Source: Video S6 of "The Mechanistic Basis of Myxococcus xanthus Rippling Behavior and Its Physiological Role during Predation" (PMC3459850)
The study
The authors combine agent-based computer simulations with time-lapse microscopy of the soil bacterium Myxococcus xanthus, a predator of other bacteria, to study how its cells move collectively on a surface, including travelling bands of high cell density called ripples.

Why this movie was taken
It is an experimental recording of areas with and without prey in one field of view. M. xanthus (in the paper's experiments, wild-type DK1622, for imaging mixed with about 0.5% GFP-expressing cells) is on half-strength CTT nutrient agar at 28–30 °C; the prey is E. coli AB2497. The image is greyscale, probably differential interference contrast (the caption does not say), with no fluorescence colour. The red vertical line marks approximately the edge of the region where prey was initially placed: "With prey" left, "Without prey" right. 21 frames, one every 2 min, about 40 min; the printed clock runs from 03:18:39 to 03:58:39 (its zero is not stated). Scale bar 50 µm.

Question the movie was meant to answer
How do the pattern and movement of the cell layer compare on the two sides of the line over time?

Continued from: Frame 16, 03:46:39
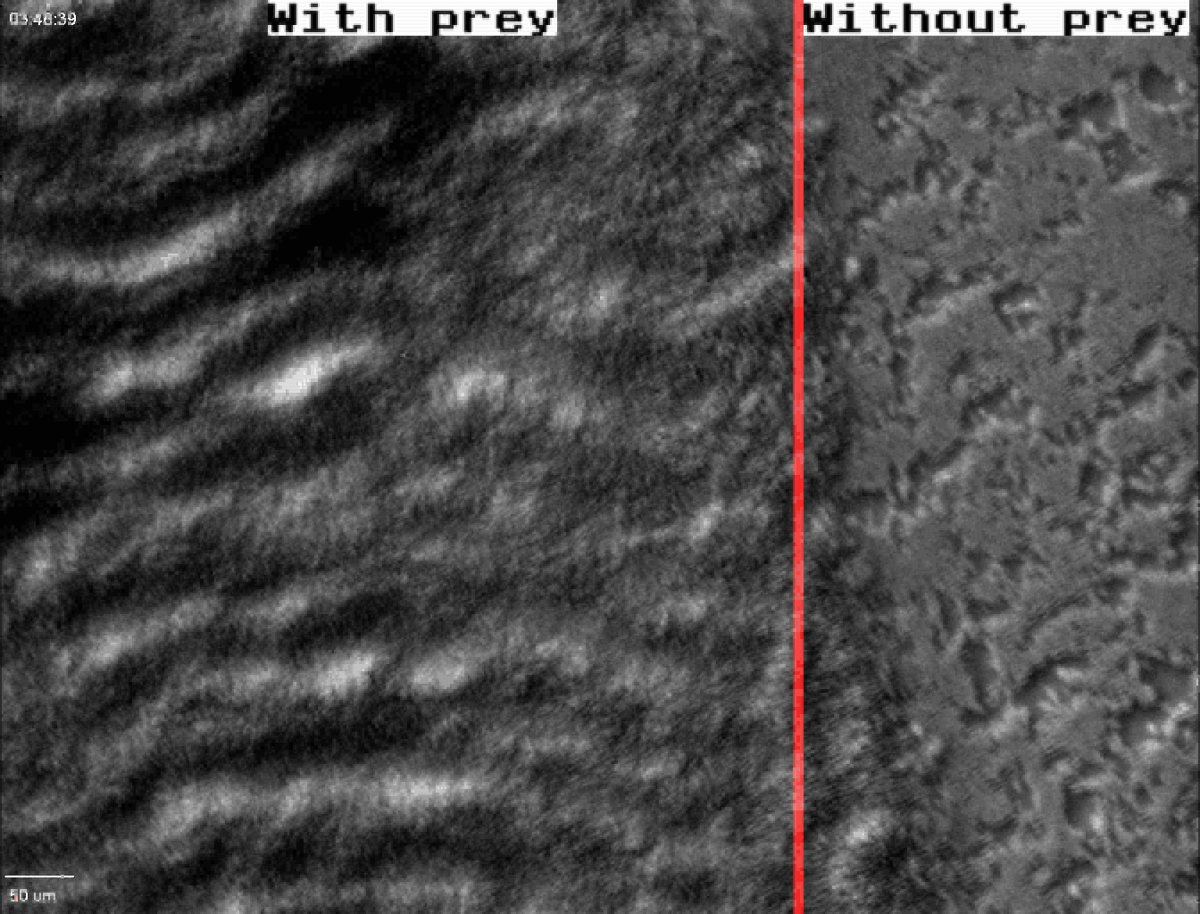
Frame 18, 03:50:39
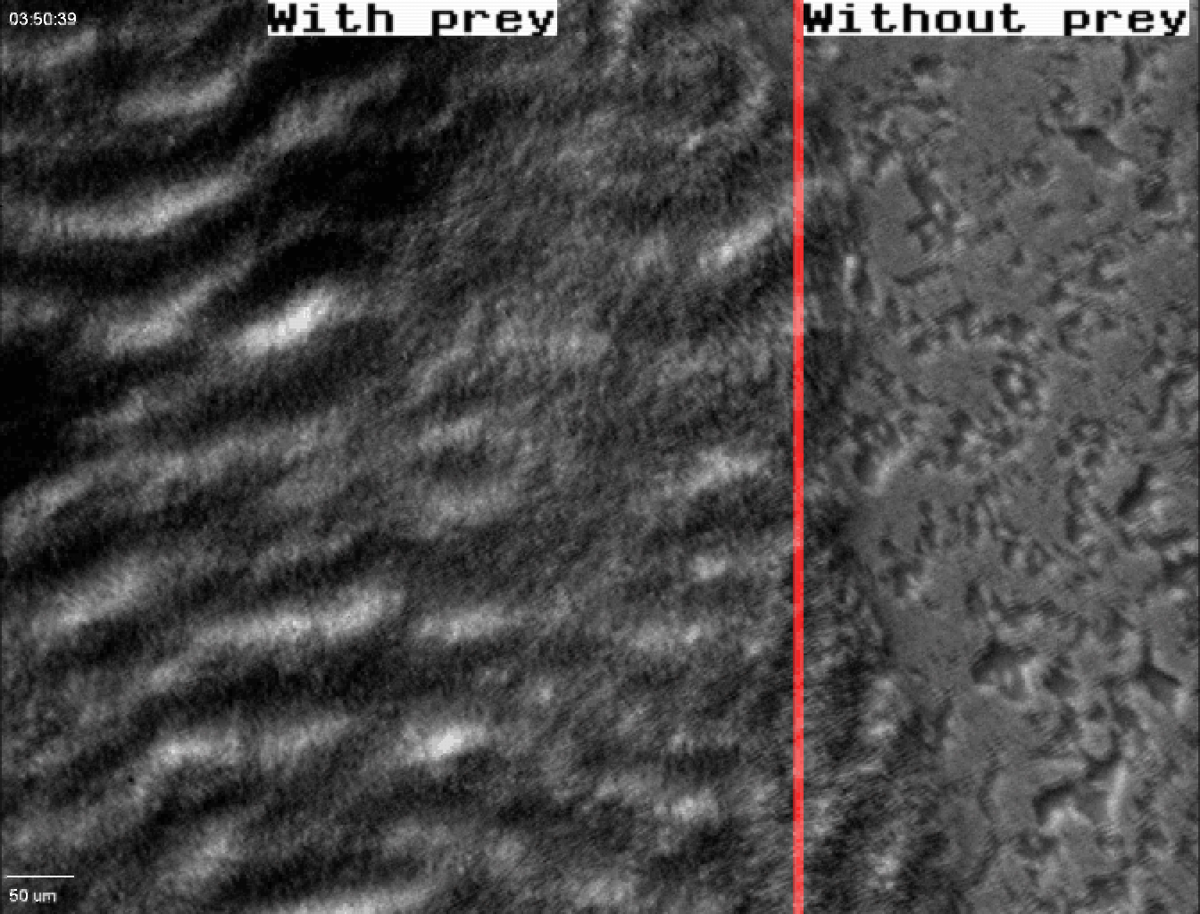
The prey-side swarm repeats its crest exchange, with each group of cells gathering, dispersing and gathering elsewhere within about 4–5 min. In the lower left, a diffuse zone between crests condenses into an intense band by 03:48:39, then loosens into weaker bands roughly 35 µm to either side. The lowest strong crest persists at first, then disperses as the weak band above it strengthens almost in place. By 03:50:39 most crests sit about 40 µm from their 03:46:39 positions, half a spacing. That matches earlier cycles and still favours opposing trains, though unresolved cell reversals leave this inferred.

Near the line, short crests fade, then return as a stack, with an arched one higher up, so local coordination again waxes and wanes. In the spillover, the compact crest gives way to dense patches that by 03:50:39 line up roughly parallel to the line, so cells there are still reorganising; its outer edge has not advanced.

Beyond the line, cells break the smoother mat into many small gaps, then partly merge these into larger ones. The consolidation of 03:46:39 was therefore transient, and still no periodic bands form.

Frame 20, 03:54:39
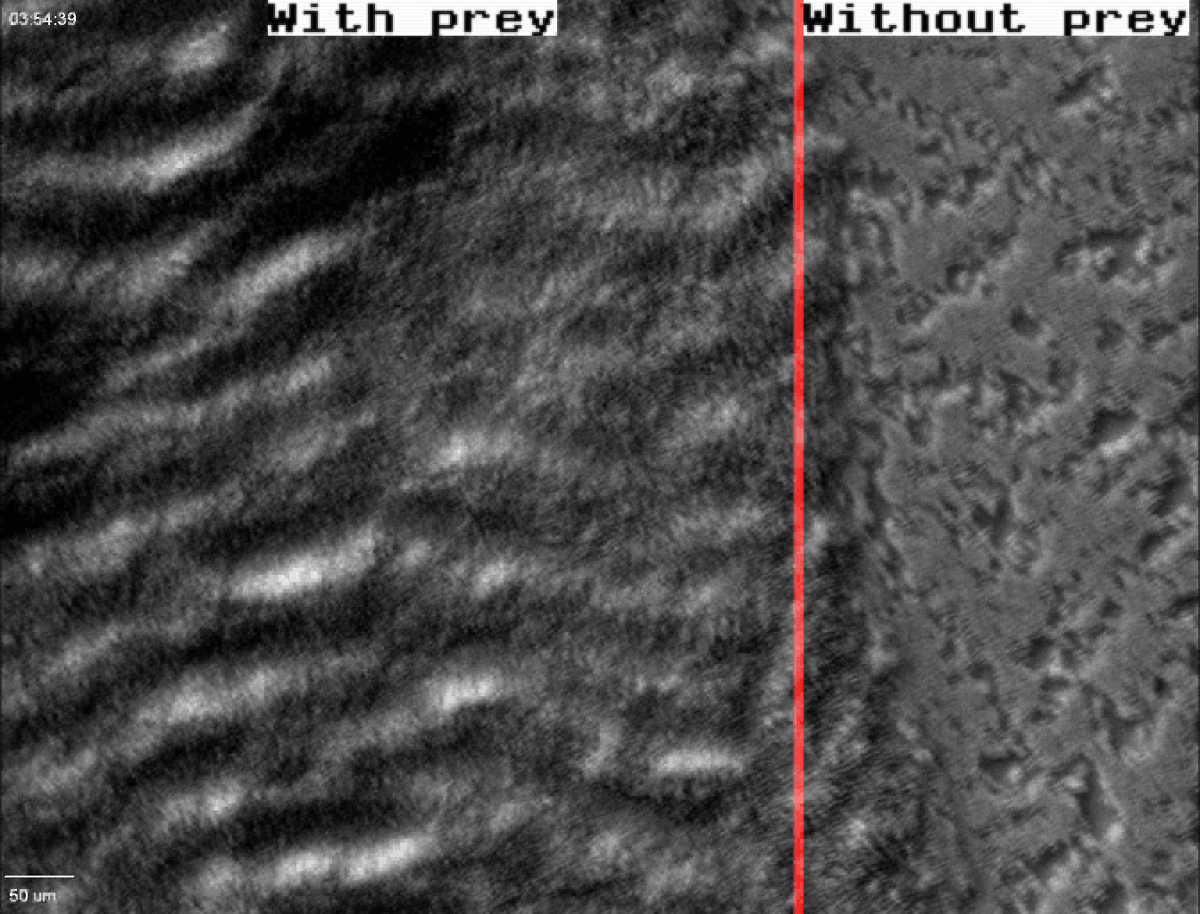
The rippling cells exchange crests once more, and the order of events again looks like opposing trains rather than one steady train. In the lower left, the long crest loosens by 03:52:39 into two narrower bands on either side. The one farther from the lower edge then condenses almost in place into an intense crest, while the other loses its end toward the central crests and strengthens at the opposite end. Higher up, a weak band also gathers into a strong crest where it stands, then thins by 03:54:39 into paler bands. Most crests end about 40 µm from their 03:50:39 positions. Lower-left crests at 03:54:39 lie close to those of 03:44:39, so the repeat is still about 10 min. Reversing cells could probably set this rhythm: isolated cells reverse about every 12 min (PMC10803039), and opposing crests would meet about every 5 min. That remains untested here.

Near the line, the short crests almost vanish and then re-form, including an intense one low down, so cells close to the prey edge keep coordinating in the same on-off way.

Beyond it, cells close most of the larger gaps and open scattered small ones, without bands. The spillover has not advanced.

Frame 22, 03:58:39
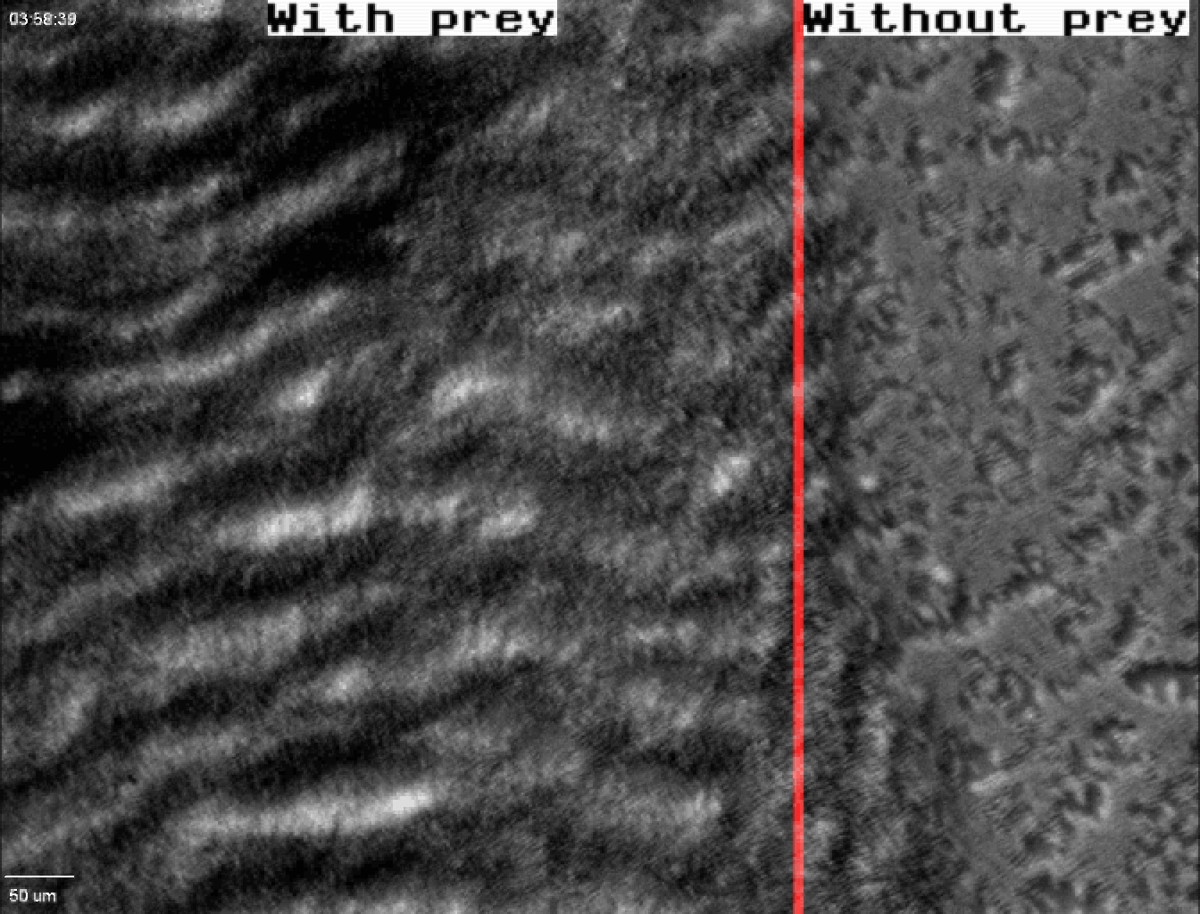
The prey-side cells pass through one more crest exchange and end the recording still rippling. In the lower left, the strongest crest gives way by 03:56:39 to weaker bands on either side, and the one farther from the lower edge then condenses almost in place. The crest below it first holds position as a row of dense patches, then loosens into a broader band. The lowest crest is replaced by a long, shallow arch that tightens into a single strong band about 35–40 µm from the old one. This supports opposing trains overlapping and separating, although reversing cells were never resolved.

Near the line, the short crests fade and return at new positions. The spillover shows faint stripes nearly parallel to the line, as its cells crowd together once more. Its outer edge ends about where it began, so this rhythm has not carried the dense layer outward.

Beyond it, cells scatter gaps through the mat, with a few straight strands, but never built periodic bands in 40 min. Rippling thus stayed on the prey side and in the dense spillover next to it, while movement did not. Whether prey cues or the denser layer sustains it remains unseparated.

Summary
Myxococcus cells glide along their long axis and periodically reverse. From other work, reversals triggered by contact between opposing cells can synchronise a crowd into crests that seem to pass through each other, and lysed prey promotes this (PMC6971385). Here the prey-side swarm was already rippling at 03:18:39, with crests about 80 µm apart in the lower left, and still rippled at 03:58:39. Cells dispersed from one set of crests and gathered about half a spacing away roughly every 5 min, so the pattern repeated about every 10 min (9–11 min between areas). Lower-left crests stood near the same places at 03:18:39, 03:28:39, 03:38:39, 03:48:39 and 03:58:39. Spacing and period give about 8 µm/min for the underlying trains. Waves in both directions are present, which favours overlapping opposing trains, although reversals were not resolved. Near the prey edge, short crests came and went in a similar rhythm, and so did crowding in the dense spillover just past it. Farther out, a patchier, apparently thinner mat kept opening and closing gaps, consolidating transiently at 03:46:39, without periodic bands. The spillover did not advance.

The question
The movie answers the pattern comparison clearly: prey-side cells form repeating, relocating crests, whereas cells well beyond the line rearrange irregularly with no detectable rhythm. Frames 03:18:39, 03:28:39, 03:38:39, 03:48:39 and 03:58:39 all show this contrast. It answers the movement comparison only partly. Both populations are active, and the wave period and speed on the prey side can be measured, but individual cell speeds and reversals are not resolved at 2 min intervals. The boundary is not sharp: the dense layer extends about 50 µm past the line, and over 100 µm near the lower edge, and its cells repeatedly crowd into crests or patches (03:28:39, 03:36:39, 03:46:39, 03:58:39) about every 9 min. It does not answer why the sides differ: prey cues and apparent cell density change together, the marked edge is approximate, and rippling was already established when recording began.

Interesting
1. Most lower-left crests lie across the direction of the prey edge, so waves there run mainly along it, whereas crests in the lower spillover lie mostly nearly parallel to the line, so waves there run across it. Yet the dense edge did not advance in 40 min, so this rippling may shuttle cells without carrying them outward. Confidence is moderate to good for orientation, low for function. Track sparse GFP cells and measure their orientation and flux across the edge.

2. Neighbouring crest groups meet at angles, including a chevron at 03:38:39, and may differ in wave direction: lower-left waves seem weighted toward the lower edge and adjoining central ones away from it. They could be domains of differing cell alignment or merely of wave phase; the chevron's smoothing by 03:42:39 supports some phase contribution. Confidence is low to moderate. Map cell orientation alongside crest phase at faster frame rates.

3. The waves repeat about every 10 min, so reversal timing could set the rhythm; reversal about every 12 min is reported for isolated cells (PMC10803039), and opposing crests would meet about every 5 min. A companion movie of ripples from the same study repeats about every 10–11 min. Confidence is good for the period and low for the cause. Image every 10–20 s, record reversals, and compare Frz mutants with altered reversal frequencies.

